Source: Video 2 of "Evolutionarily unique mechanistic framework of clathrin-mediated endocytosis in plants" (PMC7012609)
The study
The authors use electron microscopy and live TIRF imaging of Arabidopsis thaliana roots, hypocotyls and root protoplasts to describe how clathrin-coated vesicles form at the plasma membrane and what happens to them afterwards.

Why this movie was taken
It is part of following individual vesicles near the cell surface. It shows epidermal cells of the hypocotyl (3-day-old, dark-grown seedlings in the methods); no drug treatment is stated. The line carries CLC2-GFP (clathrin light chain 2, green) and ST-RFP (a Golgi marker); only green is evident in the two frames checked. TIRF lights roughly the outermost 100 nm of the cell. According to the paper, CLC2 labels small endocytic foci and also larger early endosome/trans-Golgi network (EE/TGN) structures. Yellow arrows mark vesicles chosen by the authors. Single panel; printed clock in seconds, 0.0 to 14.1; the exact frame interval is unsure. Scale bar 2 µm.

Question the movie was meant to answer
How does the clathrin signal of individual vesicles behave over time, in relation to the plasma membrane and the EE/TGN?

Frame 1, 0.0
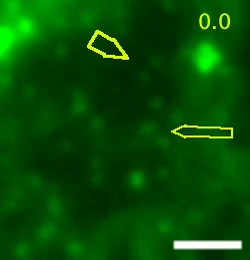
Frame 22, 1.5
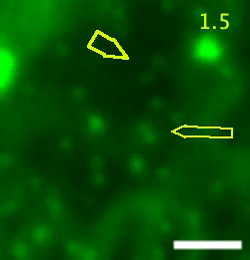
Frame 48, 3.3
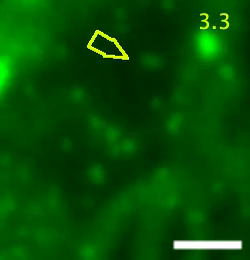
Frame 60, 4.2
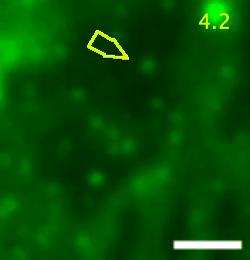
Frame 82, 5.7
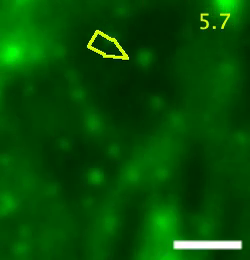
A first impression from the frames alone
One short diagonal line is used repeatedly by clathrin carriers, which pass from one fixed focus to the next. Seen: fixed foci sit in a row. A mobile body slides along the row at 0–2.4 s. A thin streak then joins two of the same foci at about 5.7–6.3 s, which the notes do not mention. A released focus moves along the same line at about 7.8–9.0 s, and a streak about 1 µm long lies on it at 9.6–10.8 s and again near 12.0 s. Inference: the reuse suggests a fixed linear guide beneath the membrane (actin cable, microtubule or ER strand) that holds coats and carries released vesicles between them. A membrane tubule joining the sites is less likely but possible. Chance alignment in a crowded field is the main alternative.

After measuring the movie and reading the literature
Clathrin spots repeatedly follow one short line
In one plant cell, clathrin signal moved three times within nine seconds along the same line of about one micrometre between two nearly stationary clathrin spots, which suggests, but does not show, a shared hidden track such as an actin filament or thin cytoplasmic strand.

Plant clathrin coats form at the cell surface, and the source paper argues that vesicles keep their coat for a time after release and are moved on actin. Is one short line in Video 2 a shared route? What is untested comes first: this movie has no usable filament marker, only one line in one cell was examined, and it was chosen by eye.

The motion itself is real. The file holds 48 distinct images, 0.3 s apart. Three episodes occupy the stretch between foci A and B. A mobile body beside A hesitates, covers B at 1.5 s and emerges beyond it at 2.1 s, leaving B much as it was. At 5.7–6.6 s signal enters from above A, appears as a streak between A and B, and ends as a displaced B. At 7.8 s A itself, still for nearly eight seconds, leaves along the line and overlaps B by 9.0 s. Nearby foci stay in place, and an offset line is nearly empty.

Is this more than crowding? Of 752 equal lines from 28 stationary foci, 51 reached three episodes; leaving out the lane and central foci, 22 of 598 did. From A, only the two lane directions of 36 did so. Yet from B many directions scored as high, and without A's own departure the A–B count is two. Automatic linking missed the early passes. The support is moderate.

A shared guide is the best reading, at about 0.6. Two-way traffic is less certain than I first judged: the clear reversal is short, and the later one may be two unresolved spots. Streaks lasting two or three images are not simply motion blur, so an elongated carrier remains possible. Actin is plausible, at about 0.4, but in three actin movies mobile clathrin spots were not consistently more on actin than stationary ones. The lane skirts a cytoplasm-poor patch, so a thin cytoplasmic strand would also do.

The phrase 'from one fixed focus to the next' is not supported: passage and overlap are seen; docking or fusion is not.

The paper gives the general idea: CCVs on filaments by EM and a model of transport on actin. Repeated use of one lane is not described in what I read; Figures 1, 2 and 4 were not opened. Vesicles carrying myosin XI-K on F-actin are known in Arabidopsis. This is a single example of a known kind of transport, with one open idea: that coats may already lie along their exit route. Fast dual-colour imaging with actin, ER and microtubule markers, plus LatB and oryzalin, would decide.

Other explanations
1. Margin of a thin cytoplasmic layer pressed by the vacuole, with no specific filament: about 0.2. For: lane lies on the dark-patch border; ridge could be cytosolic CLC2. Against: discrete, fast steps on a narrow path.
2. Chance coincidence in a crowded field: about 0.15. For: 51 of 752 lines reach 3 episodes, B has many such directions, line chosen by eye. Against: only lane directions from A reach 3; offset line nearly empty; A itself leaves along it.
3. Elongated carrier, tubule or ER strand joining the sites: about 0.15, overlapping the guide family if ER. For: weak ridge; streaks lasting 2–3 images. Against: at 8.1 s and 11.1 s the line shows separate spots.
4. Microtubule as the guide: about 0.1, within the guide family; untested.
5. Drift or file artefact: under 0.02. Frames repeat (48 distinct of 205), but neighbouring foci stay fixed.
Categories overlap, so the figures do not sum to 1.

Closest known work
Nearest opened: PMC7012609 (source): same cells and marker; coated vesicles proposed to travel on actin after scission. Left as new: several episodes on one line, one carrier passing a near-stationary focus, and a focus leaving along the line used before it.
PMC3432474 (opened passages): myosin XI-K on beads-on-a-string endomembrane vesicles trafficking along F-actin in Arabidopsis; same kind of transport; no clathrin result in the passages returned.
PMC11361644 (opened passages): 2024 review; cites slow uncoating of plant CCVs; no lane reuse in the passages returned.
Abstract openings only: PMC4775215 (yeast endocytic vesicles on actin cables), PMC8745698 and PMC10656550 (actin/myosin and microtubules with CESA carriers), PMC6355705 (plant ER–PM contacts and endocytosis).

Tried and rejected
Pair-of-foci score: the 0.69 for the lane is inflated because B's earlier position lies inside the segment; other windows gave 0.25 and 0.19. Flux along the lane: not used to claim fusion, as background drifts negative after about 8 s; lane total fell from 147 to 107 when A moved at 7.8 s, so conservation was not shown. Automatic linking: found only the 9.9–11.4 s motion in the lane, linking it to (88,114), and missed the early passes; it therefore gives no independent support for the count. Late ridge values in the A–B middle are contaminated by the spot at (88,114). Actin overlap did not separate mobile from stationary spots. The LatB movie was opened but not analysed for lanes.

